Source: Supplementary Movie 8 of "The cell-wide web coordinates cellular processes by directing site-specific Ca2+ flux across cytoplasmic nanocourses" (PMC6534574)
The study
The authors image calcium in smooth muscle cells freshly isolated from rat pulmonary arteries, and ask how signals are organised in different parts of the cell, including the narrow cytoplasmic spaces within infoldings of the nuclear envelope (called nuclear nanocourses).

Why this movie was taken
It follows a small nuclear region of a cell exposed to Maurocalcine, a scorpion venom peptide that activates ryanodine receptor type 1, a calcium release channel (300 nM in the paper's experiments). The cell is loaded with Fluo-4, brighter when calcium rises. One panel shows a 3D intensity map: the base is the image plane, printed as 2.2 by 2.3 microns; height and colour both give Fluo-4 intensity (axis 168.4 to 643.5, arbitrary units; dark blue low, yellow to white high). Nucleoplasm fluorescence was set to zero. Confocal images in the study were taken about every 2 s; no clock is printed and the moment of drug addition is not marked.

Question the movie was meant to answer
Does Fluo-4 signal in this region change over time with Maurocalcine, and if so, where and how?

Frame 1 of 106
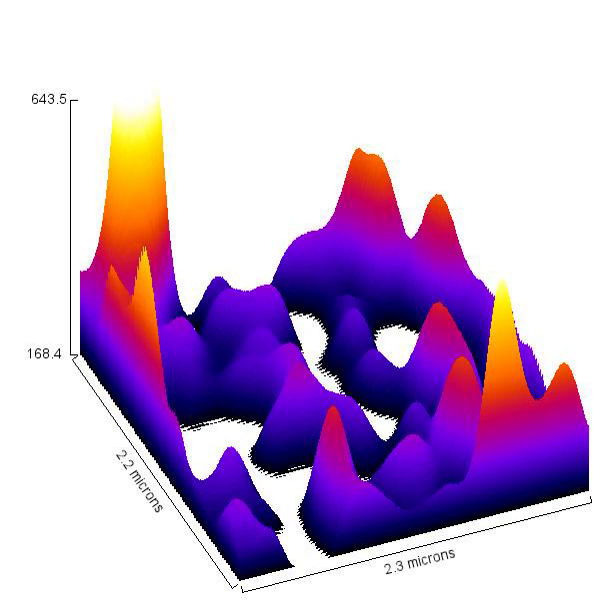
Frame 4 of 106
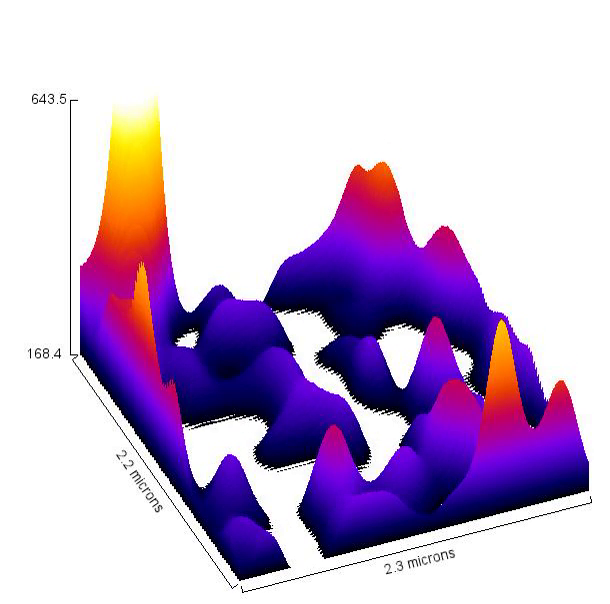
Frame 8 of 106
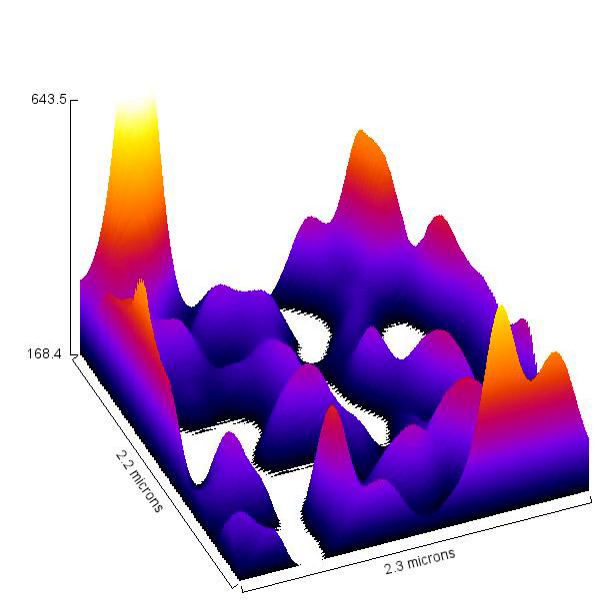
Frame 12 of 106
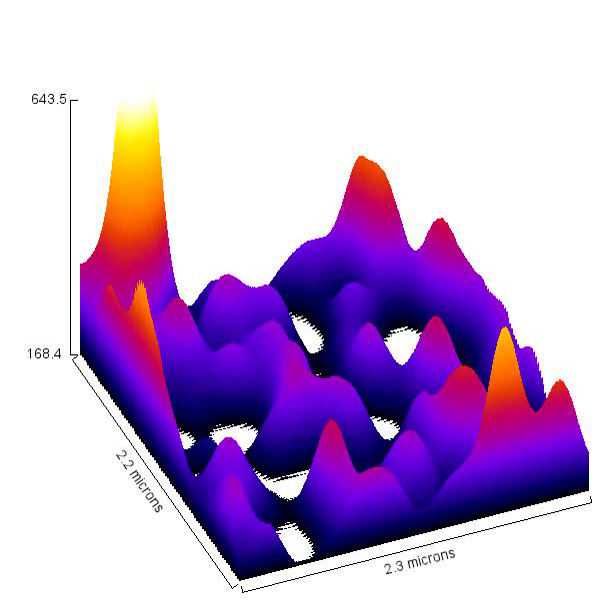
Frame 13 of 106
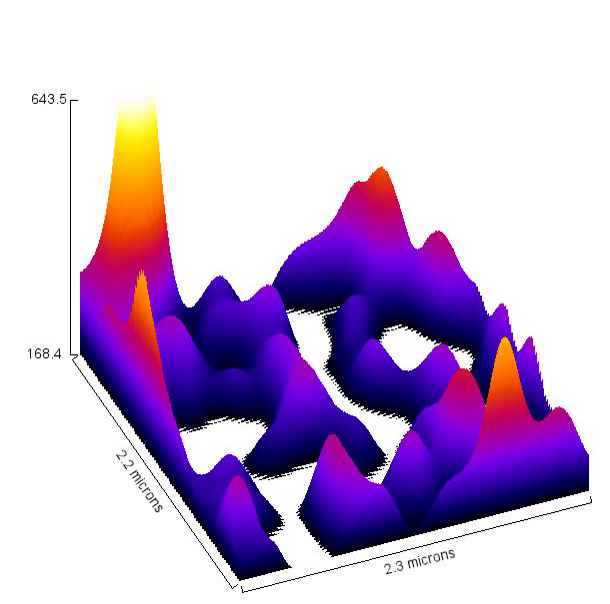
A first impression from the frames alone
The low-signal gaps keep their places while the peaks around them are replaced. Seen: two early gaps, one beside the mid-region mound and one beside the paired peaks, reopen at about the same base positions at frames 40, 52, 55 and 61-62, when the bright edge site has gone and new interior peaks dominate. Depressions remain there to frame 106, and the front notch also seems to persist. The mound stands in roughly its original place. This corrects my summary's view that the map simply no longer resembles the start: the gap layout is kept while peak dominance changes. Inference: a wholesale change of focal plane or a large slide should have changed the gaps too, so a redistribution of calcium activity among fixed clefts becomes more plausible. Small focus changes remain possible, because gaps running deep through the nucleus would survive them.

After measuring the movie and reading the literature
Dark gaps stay while calcium peaks change rank
In one small patch of an artery muscle cell nucleus treated with a scorpion peptide, the dim gaps keep roughly their places while the brightest spots change rank, mainly because weak inner spots brighten and four of seventeen early spots, all near the patch border, fade for a while.

The needed tests of cause cannot be run: there is no envelope marker, z-stack, raw image or no-drug recording of this patch. What follows is what the plot shows, in one region of one cell.

The patch is about 2.2 um of nucleus cut by thin infoldings. The authors set nucleoplasm to zero at rest, so the holes are most simply nucleoplasm and the ridges infoldings. I rebuilt a top view from the plot.

The lasting gaps are real. After frame 33 the surface closes, and holes that reopen in frames 40-62 do so at two places only; 88% of that area was near the floor at the start, against 33% by chance. The lowest quarter of early bins stays lowest 61% of the time in frames 51-62 and 57% at the end, where about 25% is chance; the highest quarter is kept no better than chance. The difference holds in the interior and in bins visible throughout, though these are only 28% of the field.

Several results cut the claim down. Only the mound gap reopens at 61-62, and the notch never does. Gaps moved by 0.07-0.24 um and brightened to about 280-330 units. Most important, peaks were mainly re-ranked: of 17 early summits, 4 were dimmer and 11 brighter in frames 51-62, and by the end 15 of 16 were brighter. All 4 that faded lie near the field border.

Full repetition was seen in 0 of 2 measured movies. With Angiotensin II both gaps and peaks last. In the other Maurocalcine movie the nucleus keeps lows somewhat more than highs, with peaks still above chance.

The interpretation is partly supported. A pure slide is a poor explanation, as no small shift restores the peaks fully, and new peaks grow on weak early ridges. But the reader's argument that lasting gaps speak against a focus change is weak: movement coincides with the swap, fading is confined to the border, and depth resolution exceeds half a micron. Border sites may also be perinuclear, which the paper already reports as weakly responsive.

The nearest known result is the source paper, which describes activation of a subset of nuclear infoldings and seems to print this region in Supplementary Fig. 6c-f, lost corner and troughs included (match by eye). What is left as new is a measurement and a brief, unexplained fading of four border sites. Lasting gaps are expected anatomy, so the finding is largely ordinary.

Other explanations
(a) Small focus change or tilt, about 0.30, not excluded. For: movement coincides with the swap; all 4 fading sites lie near the border; the Movie 7 cell grows about 6% in area; axial resolution is about 540-582 nm, so deep gaps would survive a small shift. Against: authors say they excluded cells whose focal plane moved; inner troughs persist. This overlaps with the best explanation.

(b) Border sites are perinuclear and weakly responsive, inner ones nuclear, which the paper already reports as a regional difference. This is a sub-case of the best explanation and would make it ordinary. For: fading sites are at the border. Against: no nuclear marker in this movie; all 3 non-corner border sites later brighten.

(c) Rigid slide, about 0.05. For: several window-to-window shifts of 0.04 um in one direction; with a shift the highs kept rise to 0.53 (frames 51-62) and 0.44 (89-106). Against: these do not reach the 0.86 control; gap movements are unequal.

(d) Display or occlusion artefact, about 0.05. For: about 45% of bins hidden, floor clipping, and many late summits unscored. Against: common-bin analysis and Movie 9 control.

(e) One gain applied to a fixed pattern, about 0.05. For: nearly everything, gaps included, ends brighter. Against: correlation with the start is 0.14.

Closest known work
PMC6534574 (source, opened): same experiment; unequal activation of a subset of fixed infoldings, with stills showing the gaps. Left as new: only the measurement that lows keep rank and highs do not, and that 4 of 17 early summits fade for a time. PMC7587525 (same group's review, opened): repeats subset activation and non-spread; no site fading in the passages read. PMC5349585 (opened): nuclear infoldings and nuclear calcium transients in cardiomyocytes; no gap or peak tracking in the passages read. PMC3599436, PMC9243388: search results only, not opened.

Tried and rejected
Wholesale replacement of peaks: rejected, 11 of 17 early summits brighten. All three gaps reopening: rejected, only two, and one of these at 61-62. Large slide. Splice or duplicated frames. Single gain. Occlusion or trivial overlap as full explanation. Not possible: a focus test without z data, and a numeric match to Supp. Fig. 6.

